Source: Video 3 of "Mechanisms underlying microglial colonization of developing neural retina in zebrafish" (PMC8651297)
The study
The authors image living zebrafish embryos to find out how microglial precursors, which arise outside the brain, reach the eye and the neural retina, and test which tissues and signals matter.

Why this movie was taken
It is part of the basic description of precursors and blood vessels in the eye of Tg[kdrl:EGFP; mfap4:tdTomato-CAAX] embryos; no treatment is stated. Green (kdrl:EGFP) marks endothelial cells of blood vessels; these include hyaloid vessels around the lens. Magenta (mfap4:tdTomato-CAAX, a membrane label) marks microglial precursors, and also peripheral macrophages outside the optic cup. It is a single-view 3D confocal time-lapse. The first frame shows fluorescence; the last shows the magenta cells as computer-made surfaces, so a change in their look between these displays is not biological. The caption gives 32 to 36 hours post-fertilization; the related figure says around 3.5 h. The printed clock (apparently h:mm:ss) reads 1:12:13 in the first usable frame and 1:28:15 in the last; it may jump or restart between displays. Scale bar 40 µm.

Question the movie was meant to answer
Where are the magenta cells relative to the vessels and the eye, and how do their positions and shapes change over time, if at all?

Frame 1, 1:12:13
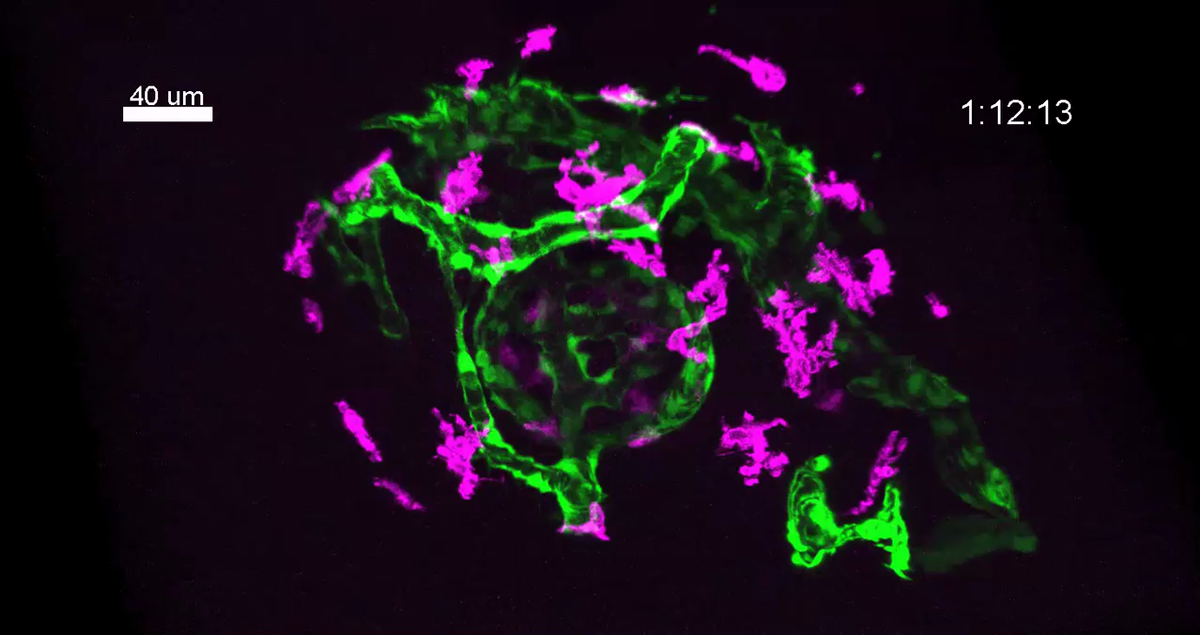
The developing eye is being settled by macrophage-lineage cells that arise outside the brain and become the retina's microglia. In zebrafish, early precursors come from primitive macrophages that leave the yolk and crawl through tissue. From other work, they enter the optic cup through the choroid fissure, where hyaloid vessels also pass, and later move into the neural retina. Endothelial cells, marked by kdrl:EGFP, could provide a path or surface for that migration. The movie asks whether precursors stay with vessels, and how they move and change shape.

At this moment the endothelium already forms a hyaloid basket around the lens, joined to a stalk that probably marks the choroid fissure, while wider vessels with open lumens run around the eye. The mfap4-positive cells are scattered. Several lie against or across vessels, including one at the stalk's base, and a few fainter ones lie within the lens outline, probably deeper on the hyaloid network. Others, farther out, are probably peripheral macrophages. Many have lobed or branched membranes, consistent with protrusive, motile cells, though one frame cannot show movement. Because depth is flattened here, overlap does not prove contact or entry into the retina, which is itself unlabelled.

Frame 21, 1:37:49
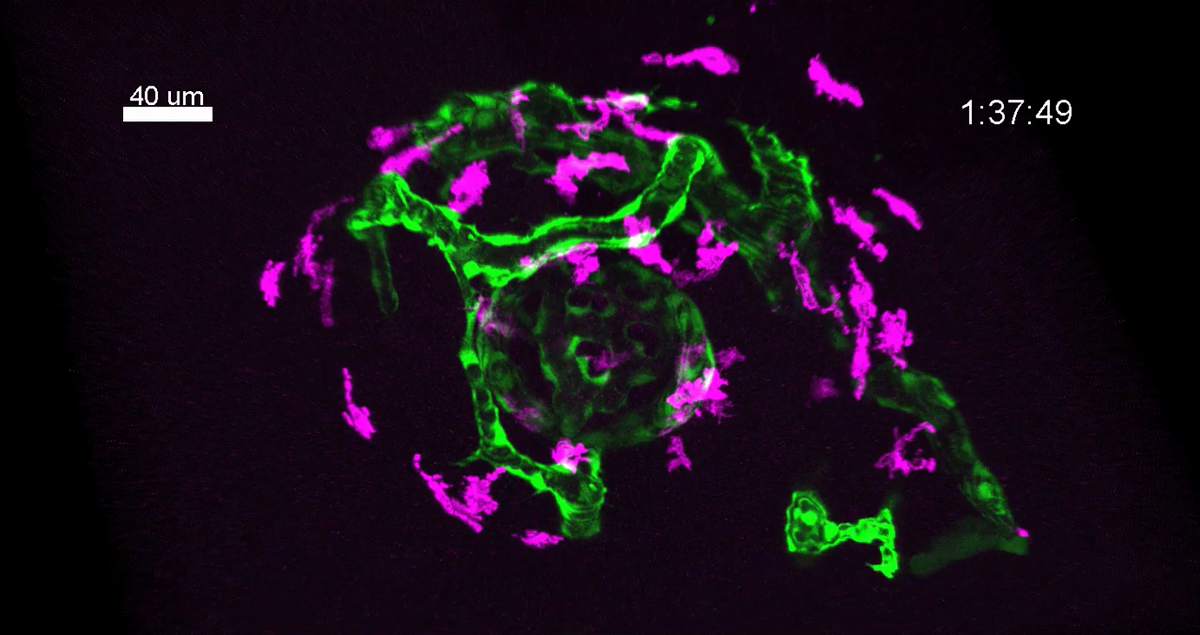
The mfap4-positive cells are actively crawling and reshaping while the vessels keep nearly the same layout, so the precursors move over an established endothelial scaffold rather than being carried by growing vessels. The clearest case is a branched cell that lay just outside the lens. An elongated cell lay beside the lens rim by about 1:21, one with fine protrusions over the rim by 1:30, and a compact one overlapping the hyaloid endothelium by 1:37. If these are one cell, it shifted roughly 35 µm in about 25 minutes. A fainter body already overlapped the rim at 1:21, so a second cell may be involved. Such cycles fit actin-driven protrusion and adhesion, though neither is labelled.

Movement is not all inward. A cell that had crossed the rim nearby withdrew toward the dorsal vessel, and several peripheral cells look slender along the outer eye. The cell at the stalk's base slid sideways along the eye's edge and lengthened, largely vacating the base. A cell now sits where the stalk meets the lens. A neighbouring ventral cell had reached toward the vessel arm leading to the stalk by 1:30, so the newcomer more likely came along that arm than by climbing from the base. Images refresh only about every eight minutes, so its path is unproven, as is retinal entry.

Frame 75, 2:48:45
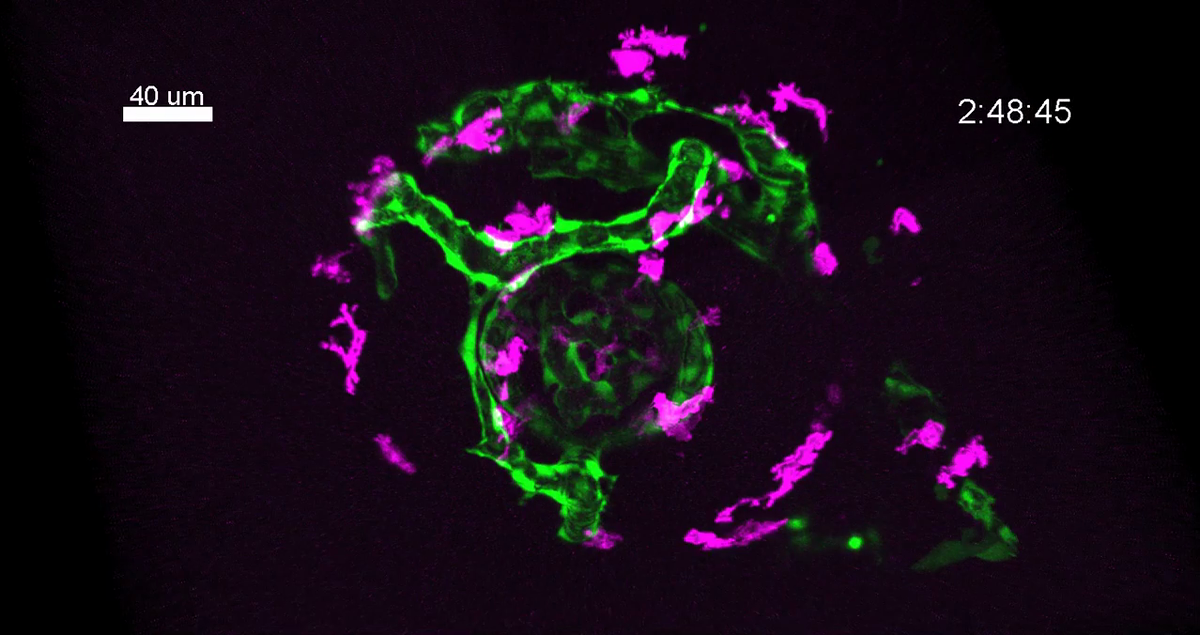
The mfap4-positive precursors keep patrolling, and their overlap with the vessels looks brief. Some cells still overlie the hyaloid network, with two bright ones now along the lens side facing the long vertical vessel. On the opposite rim, a cell stretched toward another at the lens edge around 2:08; by 2:48 a compact cell sits lower there, probably after repeated adhesion and release. Near the dorsal vessel, a cell spanned the gap to the lens from about 2:24, a possible bridge between vascular beds. A branched cell beside the vertical vessel, in contrast, moved off toward the outer eye between about 2:24 and 2:48.

The stalk receives repeated short visits. Cells lay against its side at about 1:45, 2:08 and 2:32, and slender cells gliding along the eye's edge reoccupied its base from about 2:16. The stalk–lens junction is empty again at 2:48, so these visits are not evidence of one-way entry.

The endothelium is not wholly static. A sprout that already pointed across the gap at 1:12 put out a thin bridge toward a second dorsal plexus between about 1:45 and 2:08. The bridge is thicker by 2:48, so sprouting has probably ended in anastomosis. A ventral vessel piece shrank to bright spots, through regression or drift out of the volume.

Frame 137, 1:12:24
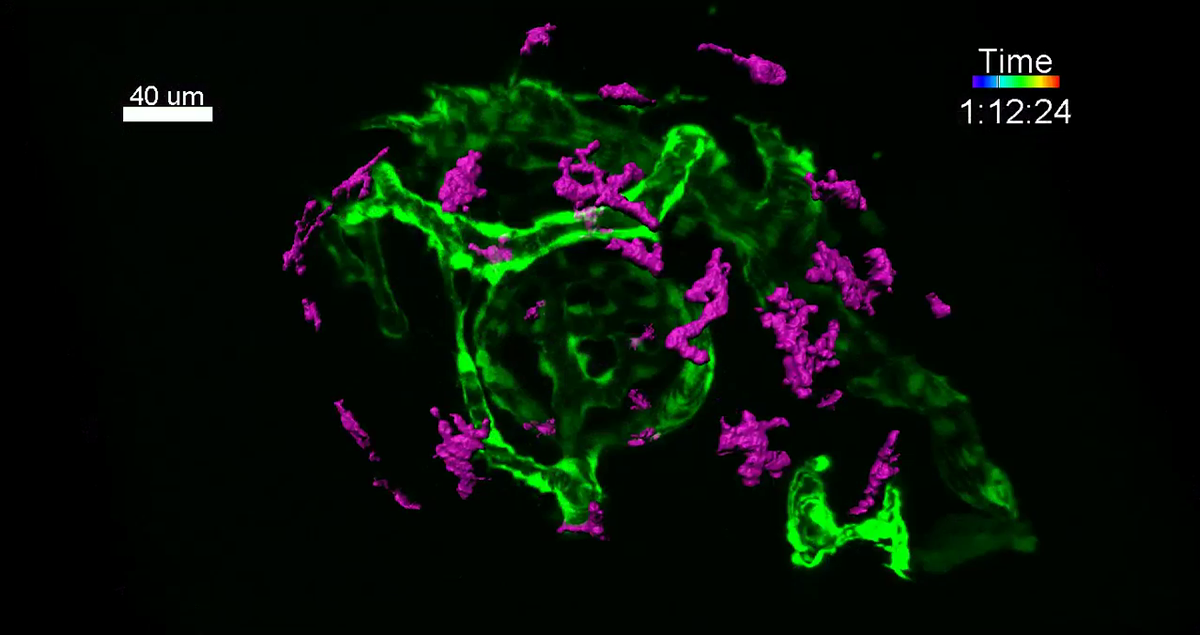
Up to 4:08, the precursors kept crawling over or close to the hyaloid and dorsal endothelium, although overlap in one view cannot prove that they grip it. A cell compact at the lens rim spread inward over the hyaloid network by 3:02. Cells then probed and regrouped there, leaving a star-shaped cell by 3:53. By 4:02 a lobed body overlapped the rim again, so the inward advance was not lasting, or a second cell had joined. The two on the opposite lens side dispersed. Along the dorsal vessel, what is probably one cell advanced about 35 µm between 3:30 and 3:53, roughly 1.5 µm per minute, a pace expected of adhesive, actin-driven crawling. A cell, probably from the ventral pair, reached the stalk by 3:30; one lay flattened across the stalk and its adjoining vessel arm from 3:53. The stalk thus attracts repeated visits, consistent with a choroid-fissure gateway, but retinal entry remains unproven.

The clock then restarts, and the precursors appear as computed surfaces, so their apparent jump back is not migration. The ventral vessel's return is likewise a rewind. Because a neighbouring wide vessel was lost with it, while the whole eye shifted by a few micrometres, drift out of the volume is likelier than regression.

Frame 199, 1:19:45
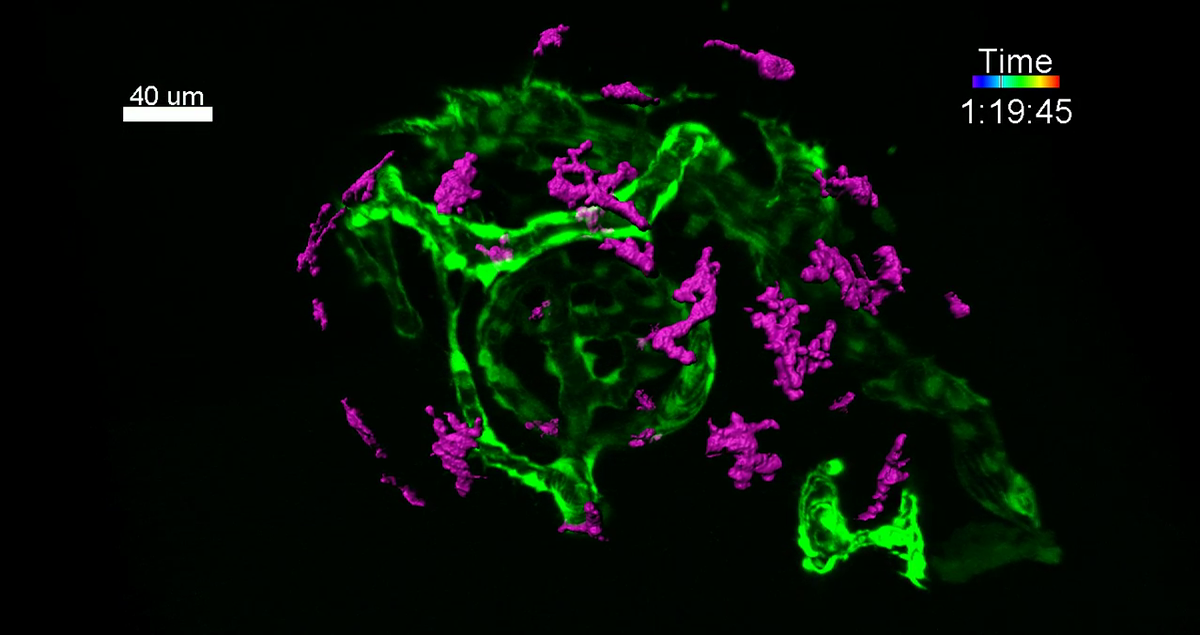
The precursors and vessels show no migration or remodelling here, because one image set, matching the fluorescence at 1:12, is held on display. Cell outlines stay nearly identical while near and deep structures slide smoothly past one another, as expected if the view is tilting around an unchanged scene; the advancing clock here tells us nothing about cell speed.

The tilt instead helps separate contact from overlap. The patch on the dorsal vessel, the cell at the stalk's base and the small cells within the lens outline keep nearly the same place relative to the adjacent endothelium. They therefore probably lie at similar depths, which suits perivascular or hyaloid association. The cell at the foot of the long vertical vessel also moves with it. In contrast, the large branched cell at the opposite lens rim slips across the hyaloid vessels, as does the lobed cell over the dorsal vessel, so much of each probably lies at a different depth.

Overlap in a single view is thus weak evidence that a cell is using the endothelium as a crawling surface. Entry into the unlabelled retina remains unproven.

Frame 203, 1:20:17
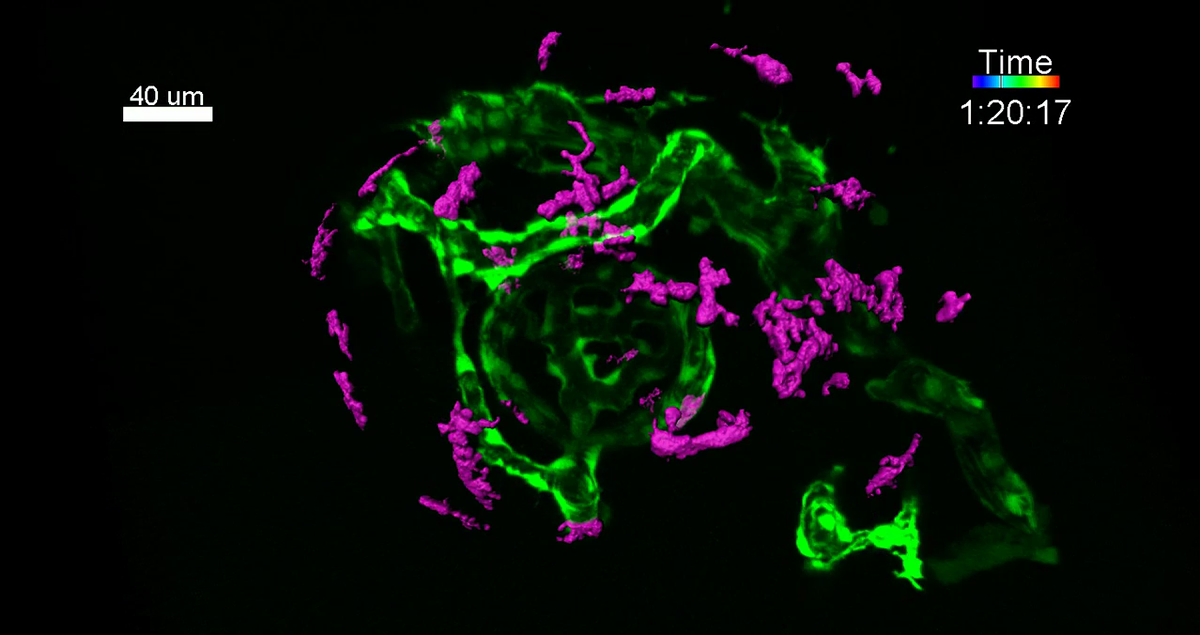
The precursors have reshaped and crawled by one imaging step, about eight minutes, while the endothelium keeps its layout. The new surfaces match the fluorescence already seen at about 1:21, so this is the same biological step shown again, not a second observation of it.

The branched cell just outside the ventral lens rim has left its place, and an elongated body about 40 µm long now lies beside the rim. It is probably the same cell, having drawn in its side branches and lengthened, as actin-driven crawling would produce. A body at its inner end blends with the hyaloid endothelium, while the elongated part stands out clearly in front. These may therefore be two cells at different depths, rather than one cell extending a leading process lensward.

Above them, the long rim cell has lost its lower arm, while a process now points inward over the lens; this could be a second cell beside it. The dorsal branched cell sends a slender process away from the lens, so protrusion has no common direction. The stalk's base remains occupied, with no visible entry.

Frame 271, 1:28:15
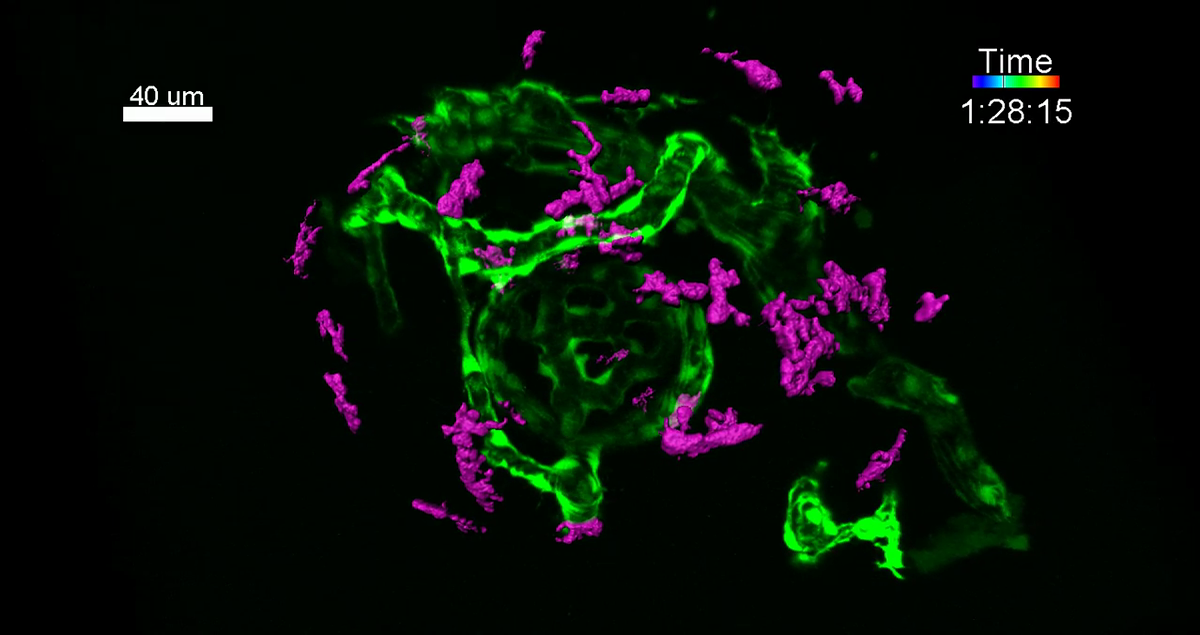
The precursors and endothelium show no clear crawling, protrusion or vessel remodelling here. Every cell keeps its outline while different depths slide past one another, so the view is tilting around one unchanged scene.

The tilt does refine where cells sit. At the ventral lens rim, the inner body keeps its place, blended with the hyaloid endothelium, while the elongated body slips away from the lens. This favours two overlapping cells, one near the hyaloid layer and one nearer the surface, over a single cell reaching between them. The small cells within the lens outline still move with the hyaloid network, and the stalk-base cell with the stalk.

The two forms at the rim above slip outward, so the process that seemed to point inward probably passes over the lens edge without following the hyaloid vessels. The slender outer cells shift with the more peripheral vessels, consistent with macrophages outside the optic cup. Retinal entry remains unproven.

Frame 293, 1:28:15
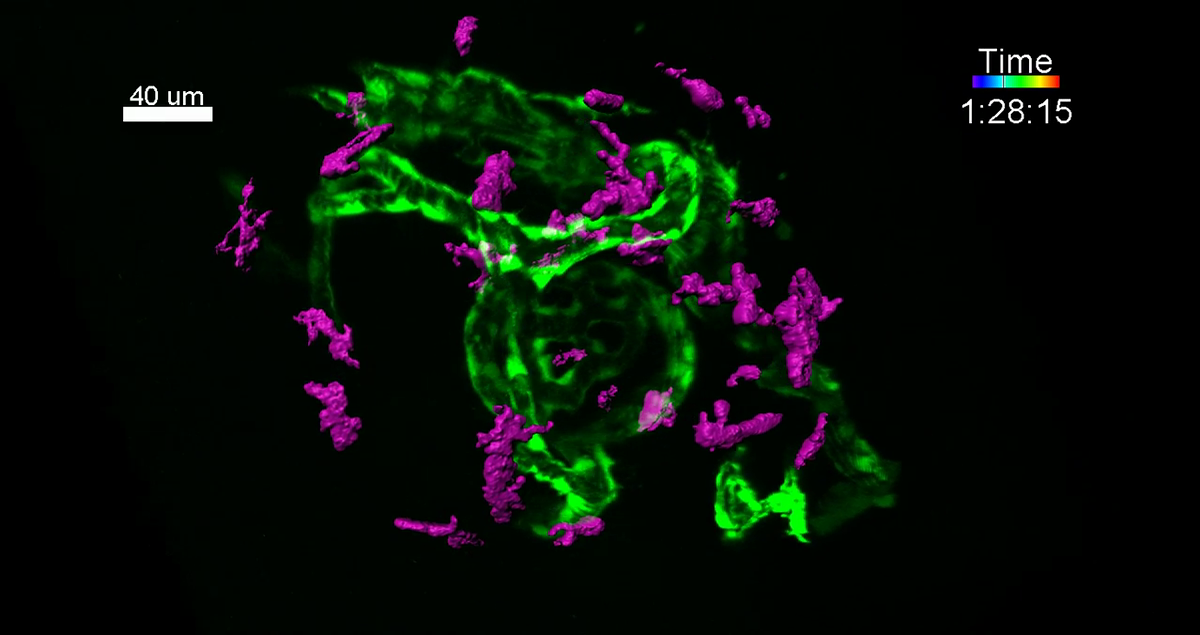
The clock is stopped, so the precursors and endothelium neither crawl nor remodel here; the view is turning around one fixed moment.

The turn settles how the ventral lens rim should be read. The two bodies there separate with a clear gap: a compact one that stays blended with the hyaloid endothelium at the rim, and an elongated one with a short knob lying well outside the lens. They are two cells at different depths, so the form seen here gives no support for a process reaching lensward from the outer one.

The compact cell is now a stronger case for hyaloid association, as are the two small cells that still move with the network inside the lens outline. The large ventral cell keeps its upper end at the foot of the long vertical vessel, supporting a place beside that vessel. Contact and retinal entry remain unproven.

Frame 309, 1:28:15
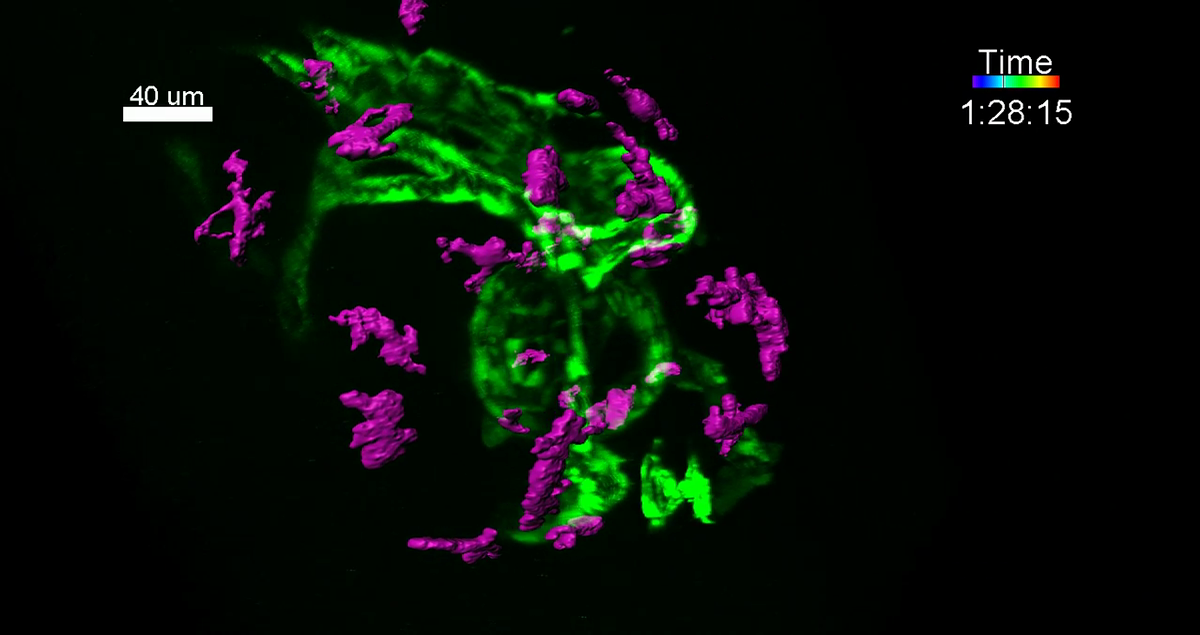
The precursors and endothelium still neither crawl nor remodel, because the clock stays fixed while the view turns further; the apparent gatherings and separations below are depth effects.

The clearest gain is the true shape of the outer cells. Those that looked slender along the eye's edge now show broad, lobed faces, so they are probably flattened against the outer eye surface and had been seen edge-on.

Near the long vertical vessel, small bodies that overlapped its upper end now lie roughly 35–40 µm away, so they probably sit deeper, free of the vessel. The large ventral cell instead keeps its upper end at the vessel's foot, near the stalk. A small body beside that end separates from it, probably a second cell.

Within the lens outline, the branched small cell crosses a thin vessel yet keeps with the inner endothelial patch, which probably places it on one face of the hyaloid network. The compact ventral rim cell stays over the hyaloid endothelium, so it remains a good candidate for hyaloid association.

A small curved cell now overlaps the opposite rim without having migrated inward. Retinal entry remains unproven.

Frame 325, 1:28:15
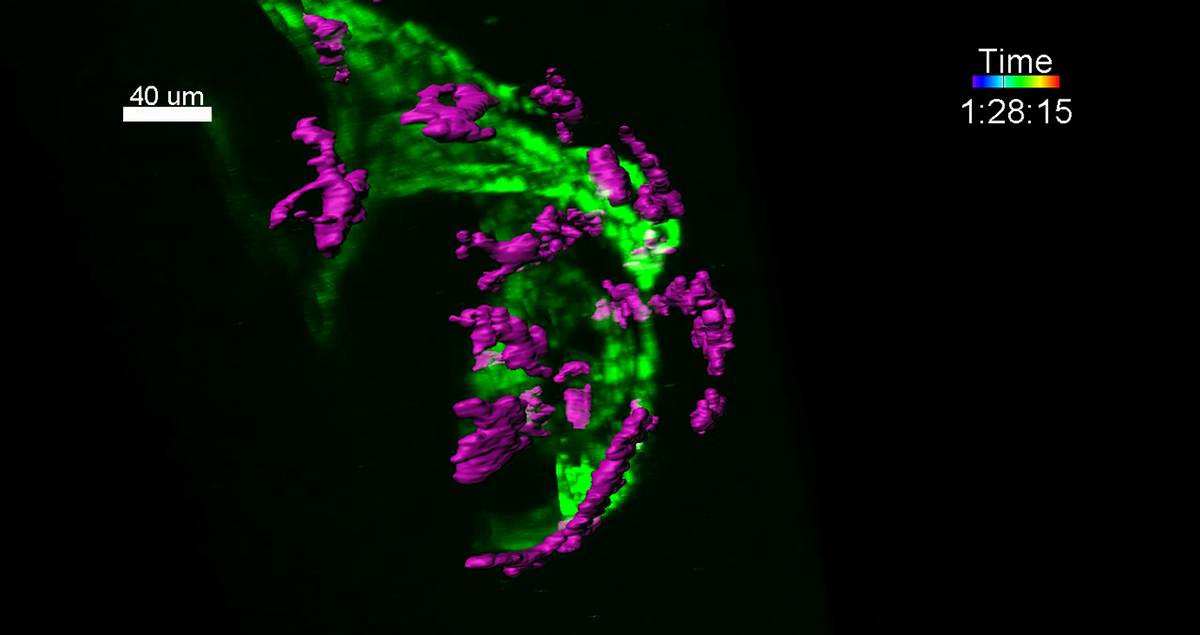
The precursors and endothelium neither crawl nor remodel, because the clock stays fixed while the eye turns to a more side-on view. The turn separates an outer population from an inner one. The large ventral cell, broad a moment ago, now appears as a thin line beside the stalk vessel, and with the slender cell below it follows a curve just outside the ventral vessel. Both are probably flattened on the outer eye surface, which suits macrophages around the optic cup, while the cells on the nearer edge of the eye turn their broad lobed faces toward us.

Several small cells instead sit inward of this curve. The body that lay at the large cell's upper end is now roughly 40 µm from it, strengthening the two-cell reading. The branched small cell keeps with the inner endothelial patch, a good case for hyaloid association. The compact rim cell slips off the bright vessel at the rim but stays over the dimmer basket. That bright vessel probably runs on the outer face of the eye, so the slip does not argue against a hyaloid position.

These inner cells are probably within the optic cup, perhaps between lens and retina, but entry into the unlabelled retina remains unproven.

